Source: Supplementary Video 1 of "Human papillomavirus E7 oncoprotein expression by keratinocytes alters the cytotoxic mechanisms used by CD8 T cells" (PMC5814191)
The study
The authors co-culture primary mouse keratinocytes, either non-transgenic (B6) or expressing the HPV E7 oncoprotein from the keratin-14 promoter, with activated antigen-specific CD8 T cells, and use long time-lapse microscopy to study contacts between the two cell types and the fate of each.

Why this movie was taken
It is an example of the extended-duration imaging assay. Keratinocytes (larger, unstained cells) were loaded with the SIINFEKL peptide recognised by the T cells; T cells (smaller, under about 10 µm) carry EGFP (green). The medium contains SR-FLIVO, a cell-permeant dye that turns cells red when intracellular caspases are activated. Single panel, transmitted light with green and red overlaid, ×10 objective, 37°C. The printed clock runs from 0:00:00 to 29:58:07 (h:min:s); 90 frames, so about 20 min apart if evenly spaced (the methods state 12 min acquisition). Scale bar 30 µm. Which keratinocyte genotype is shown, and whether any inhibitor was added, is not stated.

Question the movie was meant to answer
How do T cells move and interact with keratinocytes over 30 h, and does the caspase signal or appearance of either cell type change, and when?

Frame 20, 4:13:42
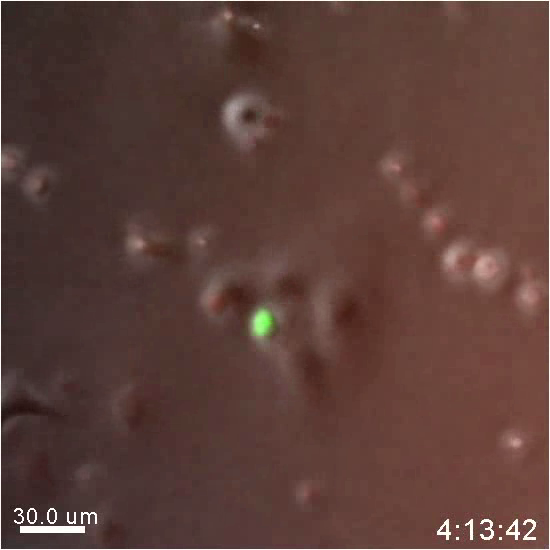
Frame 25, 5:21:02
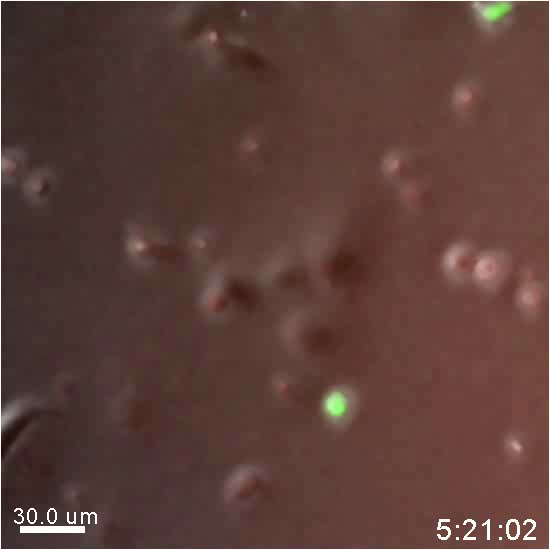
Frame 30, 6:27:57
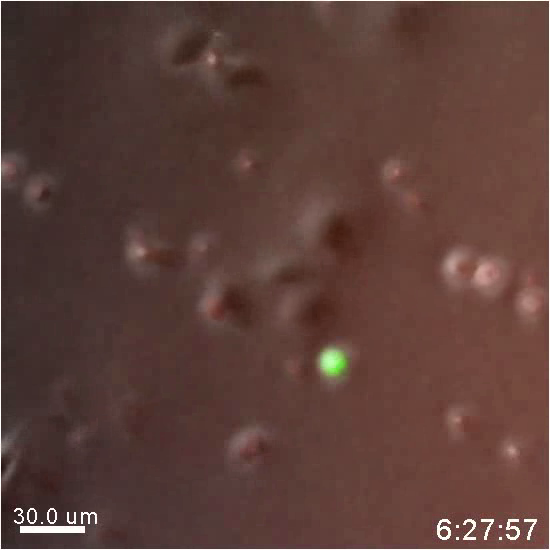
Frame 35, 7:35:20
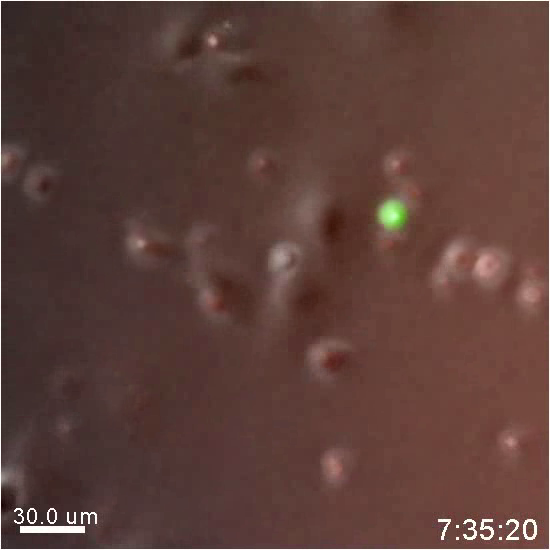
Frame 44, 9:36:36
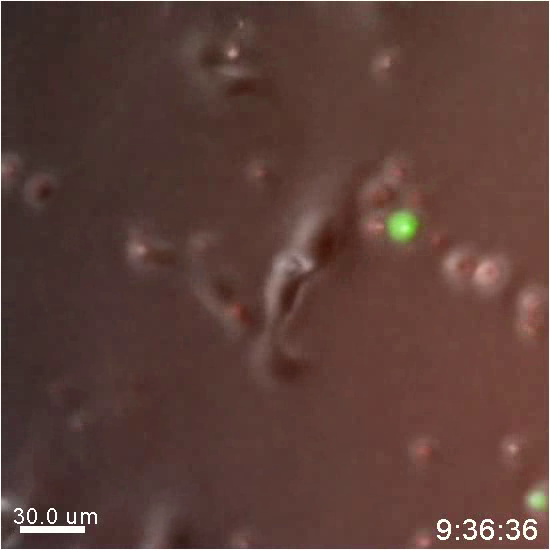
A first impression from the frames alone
T cell seems to swell after detaching, then loses EGFP without first showing clear SR-FLIVO signal: possible lytic rather than apoptotic death. Seen in frames: after 4:54 the T cell rounds. Its EGFP disc then widens gradually, by eye from about 10 µm (frames 21-28) to about 13-14 µm (frames 34-39), and its pale halo disappears. It stays a smooth disc without clear SR-FLIVO signal, its EGFP dims between 9:50 and 10:30, and its site has only a speck at 10:44. The earlier notes describe rounding and fading but not swelling. Established knowledge: apoptotic cells usually shrink, whereas swelling followed by loss of a soluble cytosolic protein fits membrane failure, as in oncosis, pyroptosis or necroptosis. Inference: this T cell may die by a route a caspase dye could miss, so T-cell loss would be undercounted. Growth or rounding before division, and defocus, are serious alternatives.

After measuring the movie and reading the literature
One killer T cell widens, then vanishes
In one film of one cell, a killer T cell that had left its targets became round, widened by about a third, dimmed slightly and then lost all visible green within 13 minutes without turning clearly red, which may mean it burst, although this single film cannot prove that or say why.

This is one cell in one movie, and the decisive tests (membrane-impermeant dye, z-stack, raw EGFP, inhibitors) cannot be run on it. One check came out partly against swelling: the same cell when crawling covered as much area (637-794 px), and another EGFP cell reached 13.0 µm. A volume above normal is therefore not shown.

Seen. After leaving the keratinocytes the T cell is compact and round, 10.6-10.9 µm at a fixed green threshold (4:27 to 5:34). It widens mainly between about 6:00 and 7:35 and holds 13.5-14.4 µm until about 10:00. The edge does not blur and stationary bodies stay equally sharp, so stage focus drift is unlikely. Green is clipped in the compact state, so EGFP conservation during widening is untestable.

From 9:50 to 10:30 total EGFP falls about 30% while relative diameter stays about constant (12.6 to 12.0 µm). Fixed-threshold area falls with the dimming. At 10:44 the site is at background and background green is unchanged. A bright spot had sat at the cell's centre; a sharp, colourless speck now lies 6-7 µm away and drifts. It may be the remnant. Departure between frames remains possible: the cell had been nearly still for hours, but earlier jumps reached 53 µm. The green object in frame 49 is much dimmer and probably another cell.

Red. Two of two dying keratinocytes reach +25-29. With clipped and bright pixels removed, the T cell's final red excess (9.1) equals its value while crawling (8.4). It did rise from 2.6 in the compact phase, so a weak signal is not excluded.

Inferred. Rupture is the best single account of this cell (about 60%). The cause is untested. Ballooning can follow caspase-3 activation, and T-cell death was blocked by a caspase-3 inhibitor in this group's earlier assay, so a caspase-independent pathway is not favoured.

Source paper. All seven figures and the supplement were viewed. The legend says the T cell dies 'becoming red'; the tracked cell shows no clear red. T-cell death is given only as percentages scored by red change. The Fig 1E panel labelled 13 h is stamped 0:13:22.

Literature. Swollen, necroptotic antigen-specific CD8 T cells are already reported, and swelling then rupture is the known lytic sequence. What is left is one filmed candidate whose death red-only scoring would probably have missed. Whether the assay undercounts T-cell death in general is untested.

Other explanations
(a) Left intact or swept away between frames 48 and 49: about 20%. It moved under 5 µm per interval for 13 intervals, but earlier jumps reached 53 µm. The green object in frame 49 is dimmer (total 15.7k versus 51.5k) and resembles other dim cells in frames 40-44 (8-15k), so it is probably another cell.

(b) Shape or attachment change, or normal size variation, not swelling: about 20% for the widening step; crawling area and a second EGFP cell overlap the range. It does not explain the loss.

(c) Defocus of this cell alone: about 8%; edge blur did not rise.

(d) Clipping artefact: explains part of the apparent brightness rise; contours at unsaturated levels still widen.

(e) Classical apoptosis turning red, as the legend states: about 10%; no shrinkage and red no higher than in the crawling cell. The slow rise from 2.6 to 9.1 is the point in its favour.

(f) Mitotic rounding or growth: under 5%; round for over 4 h, no daughters.

(g) Phototoxic trigger: possible; the 2014 paper notes light-induced keratinocyte membrane damage and swelling.

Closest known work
Nearest in biology: PMC5177869 (opened). Antigen-specific CD8 T cells die by apoptosis and by necroptosis, in equal percentages at day 7 of Listeria infection in control mice; necroptotic cells are recognised as swollen. Left as new here: only a live sequence of one candidate cell, in a keratinocyte co-culture.

Nearest in method: PMC4011687 (opened). Same group and assay; loss of EGFP already taken as T-cell death or exit, T-cell death scored by EGFP-to-red change, Z-DEVD-FMK abolishes it. No swelling in the passages read.

PMC6994697 (opened): lytic death as swelling then rupture with a steep mass drop, in prostate lines.

PMC5216131 (opened): caspase-3 cleavage of DFNA5 gives ballooning secondary necrosis, so ballooning does not show caspase independence.

PMC6288192 (opened; abstract and start of introduction): GSDME's role may be limited in Jurkat T cells and THP-1 monocytes.

PMC5520949 (opened): same assay; no swelling found in the passages read.

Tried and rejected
Tests the claim needs that cannot be run: membrane-impermeant dye, z-stack or volume, raw unclipped EGFP, caspase or RIPK3 inhibitors, a second cell. Tests run: focus (edge blur and stationary neighbours), clipping, departure, red sensitivity, size of other EGFP cells (came out partly against swelling). Disc and sphere fits before frame 27 rejected as degenerate. The first keratinocyte red control used wrong coordinates and found nothing; corrected in a check. The whole-cell red measure is pulled negative by the bright, clipped spot; replaced by a masked one. Searches for live imaging of swelling death of cytotoxic T cells gave no direct match.

